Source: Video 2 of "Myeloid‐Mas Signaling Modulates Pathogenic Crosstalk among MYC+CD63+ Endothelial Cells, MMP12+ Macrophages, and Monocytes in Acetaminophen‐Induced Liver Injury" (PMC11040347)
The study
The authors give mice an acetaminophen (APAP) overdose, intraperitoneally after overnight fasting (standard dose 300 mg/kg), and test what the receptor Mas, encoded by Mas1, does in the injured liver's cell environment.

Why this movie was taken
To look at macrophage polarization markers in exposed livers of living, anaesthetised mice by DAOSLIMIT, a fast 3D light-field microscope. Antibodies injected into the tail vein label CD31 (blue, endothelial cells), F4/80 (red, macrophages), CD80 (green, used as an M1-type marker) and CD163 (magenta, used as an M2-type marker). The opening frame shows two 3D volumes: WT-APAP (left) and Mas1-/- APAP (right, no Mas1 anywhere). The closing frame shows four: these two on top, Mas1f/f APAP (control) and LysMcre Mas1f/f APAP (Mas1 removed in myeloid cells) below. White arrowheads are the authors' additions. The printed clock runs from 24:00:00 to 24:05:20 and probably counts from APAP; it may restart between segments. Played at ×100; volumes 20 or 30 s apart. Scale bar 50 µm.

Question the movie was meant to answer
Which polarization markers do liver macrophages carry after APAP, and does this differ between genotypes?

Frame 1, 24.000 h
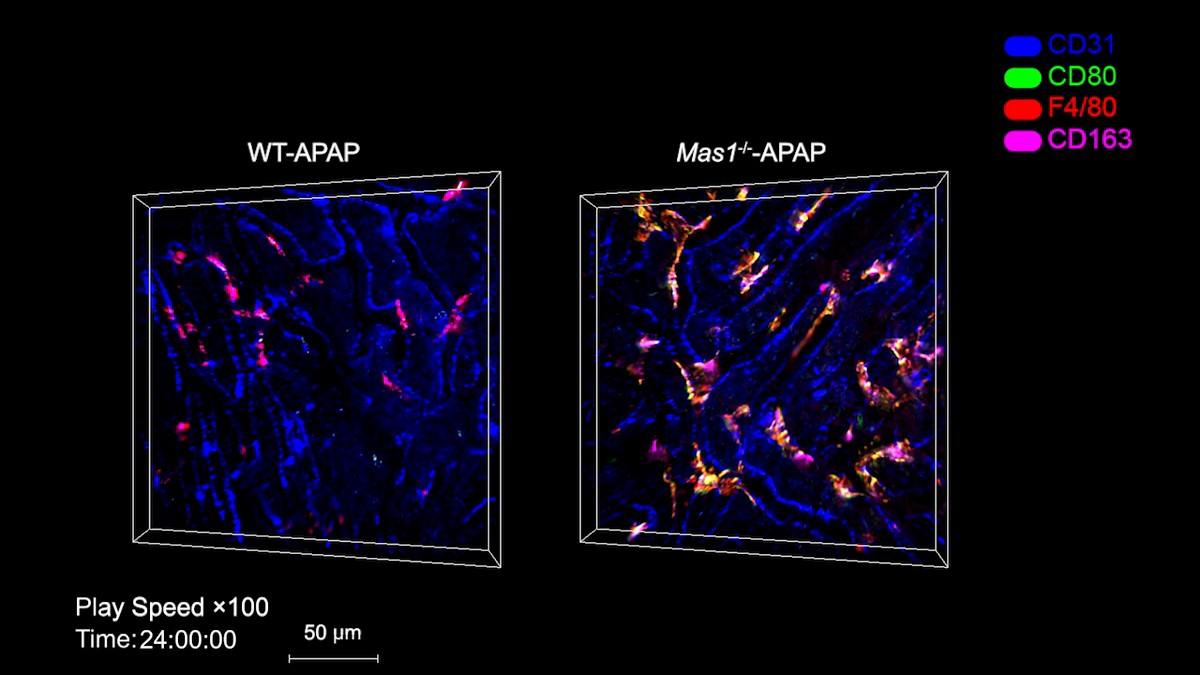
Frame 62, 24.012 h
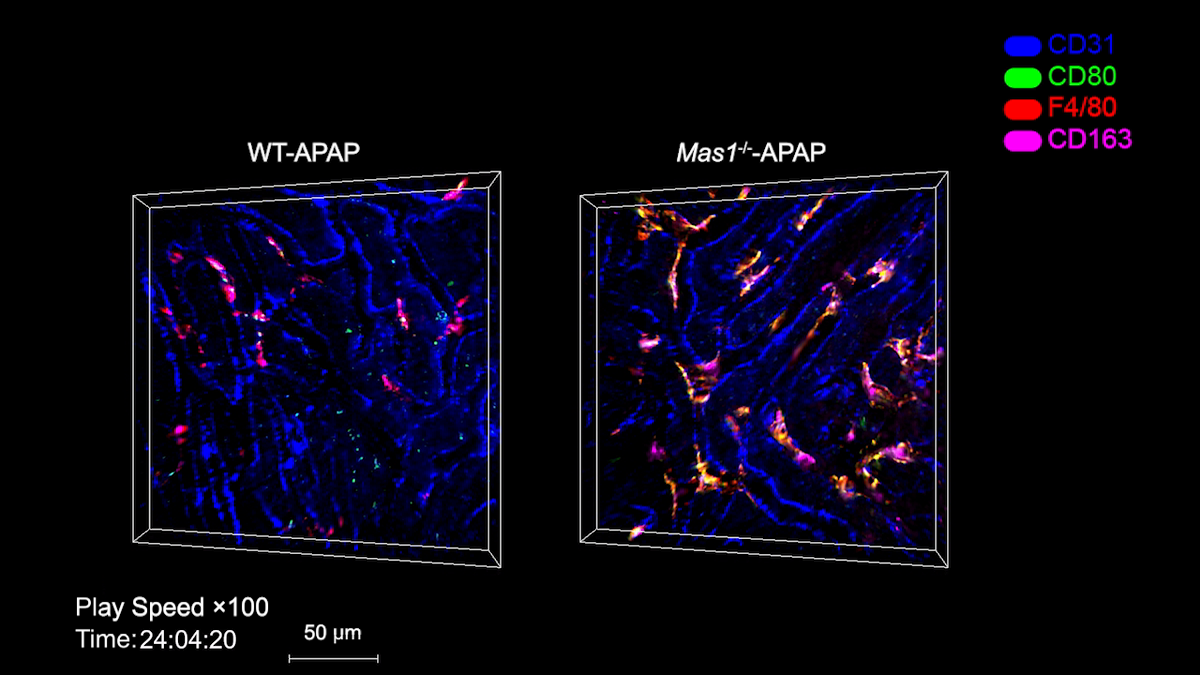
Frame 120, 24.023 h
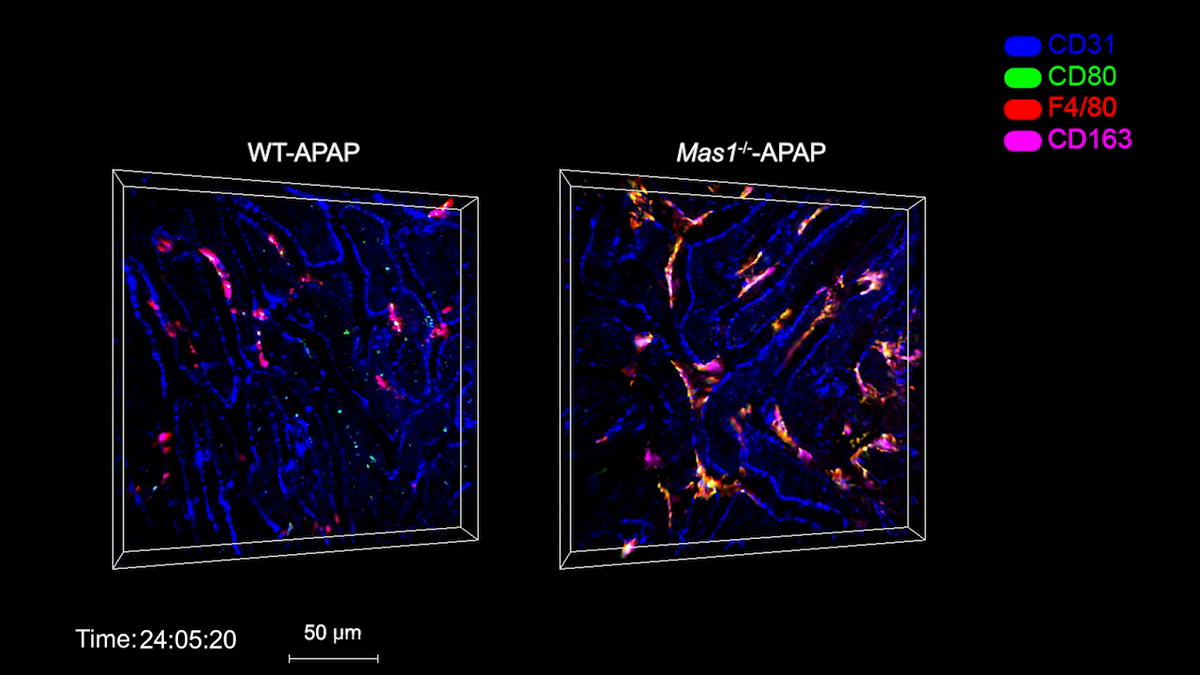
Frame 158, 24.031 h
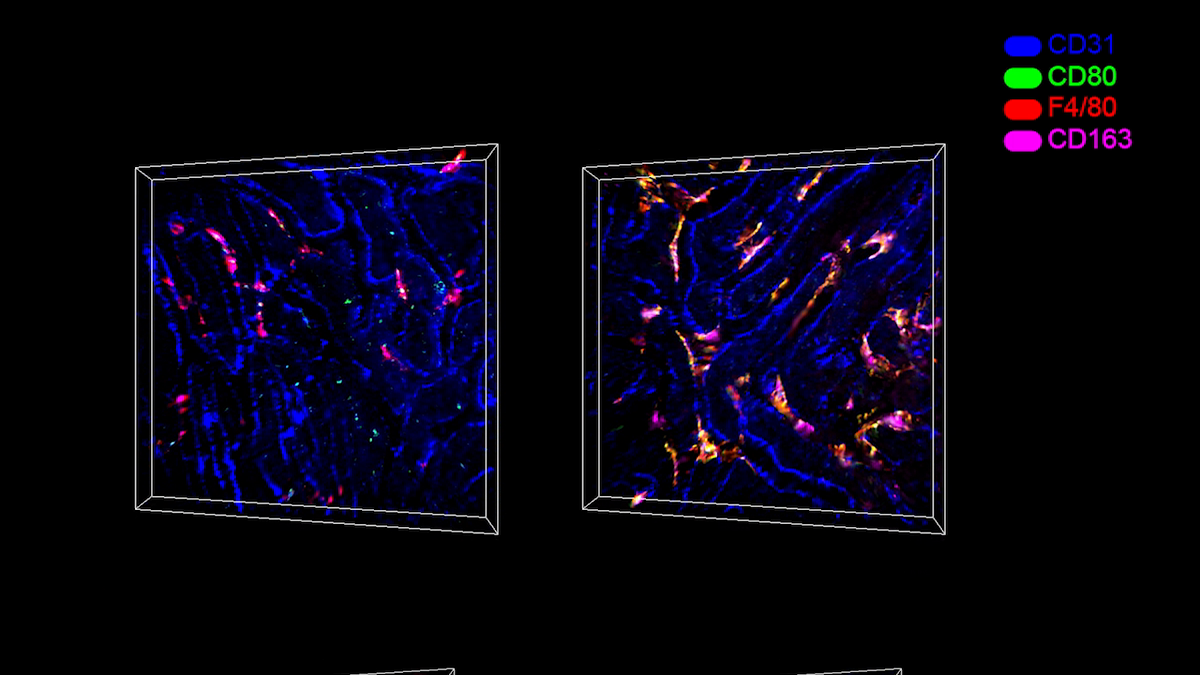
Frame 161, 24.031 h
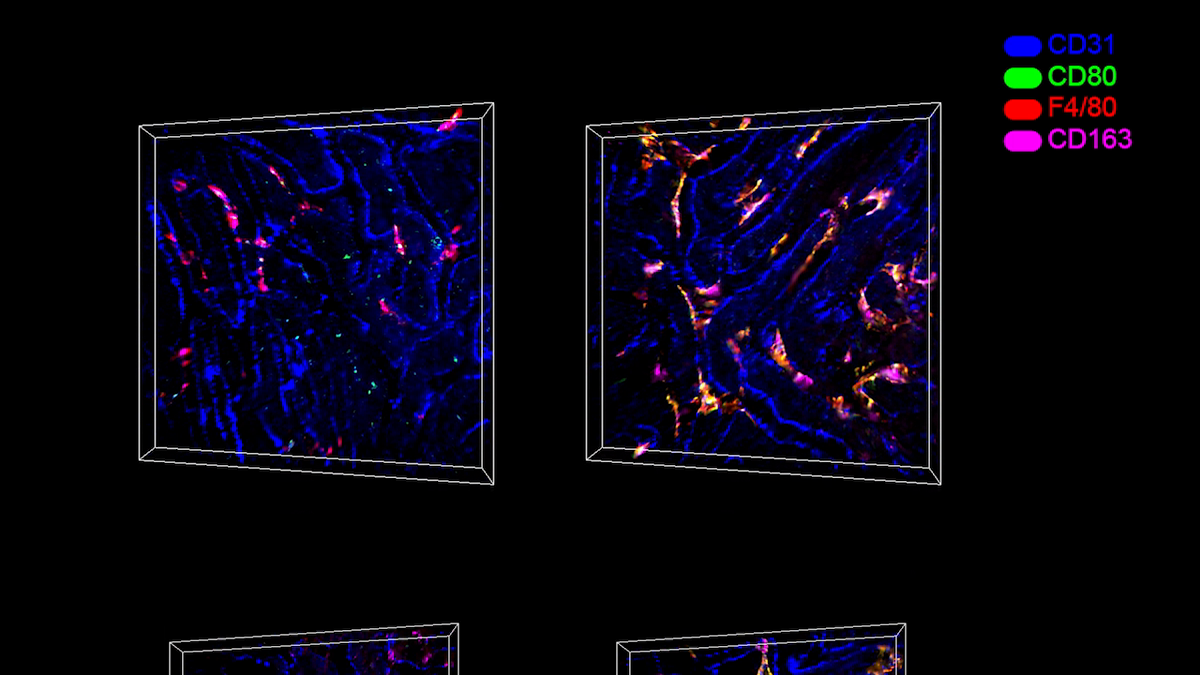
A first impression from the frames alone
Mas loss adds CD80 to macrophages that keep CD163, giving a mixed rather than M1-switched state. Seen: many macrophages in both knockouts carry CD80 with F4/80 and CD163 along the same bodies and branches, and the overlap survives the turning views. Most control macrophages show F4/80 with CD163 and little CD80. A simple M2-to-M1 switch would remove CD163. Inference: myeloid Mas may restrain a co-stimulatory programme without controlling the CD163 programme. Cells could be in transition, or efferocytic yet able to present antigen. More antibody capture through Fc receptors, or autofluorescence in larger phagocytic cells, could produce the same multi-marker look. There is one field per genotype.

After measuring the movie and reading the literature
Mas-deficient injured-liver macrophages show mixed M1/M2 markers (authors' own result)
In one imaged field each from two kinds of mice lacking the receptor Mas, many macrophages in the acetaminophen-injured liver carry an inflammatory marker (CD80) together with signal consistent with a repair-type marker (CD163), which the authors already report as a mixed M1/M2-like state.

The controls that would settle the movie, unstained, isotype or Fc-blocked intravital livers and more fields, could not be run and I found none in the paper. Everything below is for one field per genotype.

Macrophages in both Mas-deficient fields carry more CD80 than their controls, together with blue signal consistent with CD163. Bodies positive for both number 18 of 25 in Mas1-/- and 12 of 22 in LysMcre Mas1f/f, against 0 of 15 in WT and 2 of 23 in Mas1f/f. Some minutes later they are 21 of 30, 8 of 20, 3 of 14 and 2 of 24. So "most" holds for Mas1-/- only. Equally bright control macrophages show almost no green, chance overlap is at most 5%, and the overlap survives the turning views.

Measurements against the reading: at matched red the blue is lower in both knockouts, so CD163 is present but not unchanged. CD80 and blue do not co-vary within bodies (partial r about zero), and 16% of Mas1-/- macrophage pixels are green without blue. CD163 cannot be fully separated from F4/80 over CD31, although blue in most bodies exceeds a local ring.

The result is the authors' own. Figures 2H and S18H show these volumes, with arrows defined as CD80+CD163+ macrophages, and the text calls the state mixed M1/M2-like in both knockouts. Support comes from Fc-blocked flow for CD86 and CD206, n=4, and from Kupffer cells treated with endothelial medium or lactate. The text names CD86 and CD206 when citing this video, a labelling slip.

Seen: a mixed marker look. Untested: its cause, and whether myeloid Mas restrains a co-stimulatory programme independently of CD163. Direction is unsettled. Representative flow plots keep total CD86+ level while CD86 single-positive cells fall, suggesting that the M2-type marker is gained; culture images suggest that CD86 is gained.

Antibody capture or uptake remains a real rival. No Fc block is listed for the injected cocktail, the flow effect is smaller, and the LysMcre liver in Video 3 shows many multi-channel bodies with other antibodies.

The nearest outside work is Mas agonism raising CD163 after brain haemorrhage (PMC11041011), a two-way switch. CD80 with CD163 is also common on human classical monocytes (PMC6046240). None of the three other movies viewed carries these antibodies. Score low: real in the pixels, already published in the source.

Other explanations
1) Antibody capture through Fc receptors, or uptake by activated or damaged cells: about 20% as main cause, plausible as a contributor. For: no Fc block listed in the injected cocktail, though flow had it; movie contrast exceeds flow (about 21 to 35%, 22 to 32%, read from bars); Video 3 LysMcre liver shows many multi-channel (white, cyan, yellow) bodies along sinusoids and its control few, with a different antibody set. Neutrophils and WGA uptake could also give that. Against: control macrophages bind F4/80 and CD163 antibodies without similar CD80; Fc-blocked flow agrees in direction. 2) Autofluorescence or spectral spillover in large phagocytes: about 10%. For: green follows red in knockouts (r 0.56-0.72); Video 3 as above. Against: equally red control macrophages lack green; no comparable branched multi-colour bodies seen in Videos 1 and 5 (different dyes and gains, weak). 3) Field or injury-zone choice, or panel display gain: about 5% as sole cause; direction agrees in both pairs but effect size rests on one field each. 4) Touching CD80-only and CD163-only cells: not resolved by the render; near-zero partial correlation leaves it open in part, while flow contains double-positive single cells for CD86/CD206.

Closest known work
Nearest: PMC11040347 (source; opened): same movie, same conclusion in both knockouts; nothing of the observation is left as new. PMC11041011 (opened at passages): after brain haemorrhage the Mas agonist AVE0991 lowers CD16/32 and iNOS and raises CD163 and Arg1 in Iba1+ cells, and A779 reverses the blot changes (iNOS, CD163); a two-way switch in another organ, markers stained singly. PMC7730394 (opened at passages): rat acetaminophen injury, CD68+ early, CD163+ later, MHC II/CD163 and CD204/CD68 double labelling; same injury, no Mas. PMC6046240 (opened at passages): over 80% of human classical and intermediate monocytes are CD80+CD163+, so the pair is not exclusive. PMC7897679 (opened at passages): transition macrophages after acetaminophen; no CD80/CD163 result found. PMC6154930, PMC11615060, PMC10525853 (not opened; search openings only): mixed M1/M2 monocytes/macrophages in systemic sclerosis and heavy drinking.

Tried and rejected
The first green/blue count used boxes containing outlines and text and gave a false 74% CD80+ in WT; discarded, redone inside the outlines. Red-to-green leak as sole cause: rejected by brightness matching. Chance overlap: rejected for CD80 by shift null; CD31 alongside as sole source of blue: unlikely by local ring. Closing four-panel segment: same fields, not counted as replication. Bleaching or drift: LysMcre CD80 share falls 0.56 to 0.40 and WT rises 0.06 to 0.13 over 5 min, never closing the gap. Other movies as staining controls: different antibodies; Video 3 gives some support to the capture/uptake rival. My earlier reading of the flow as evidence against added M1-type marker is weakened by Fig S9.

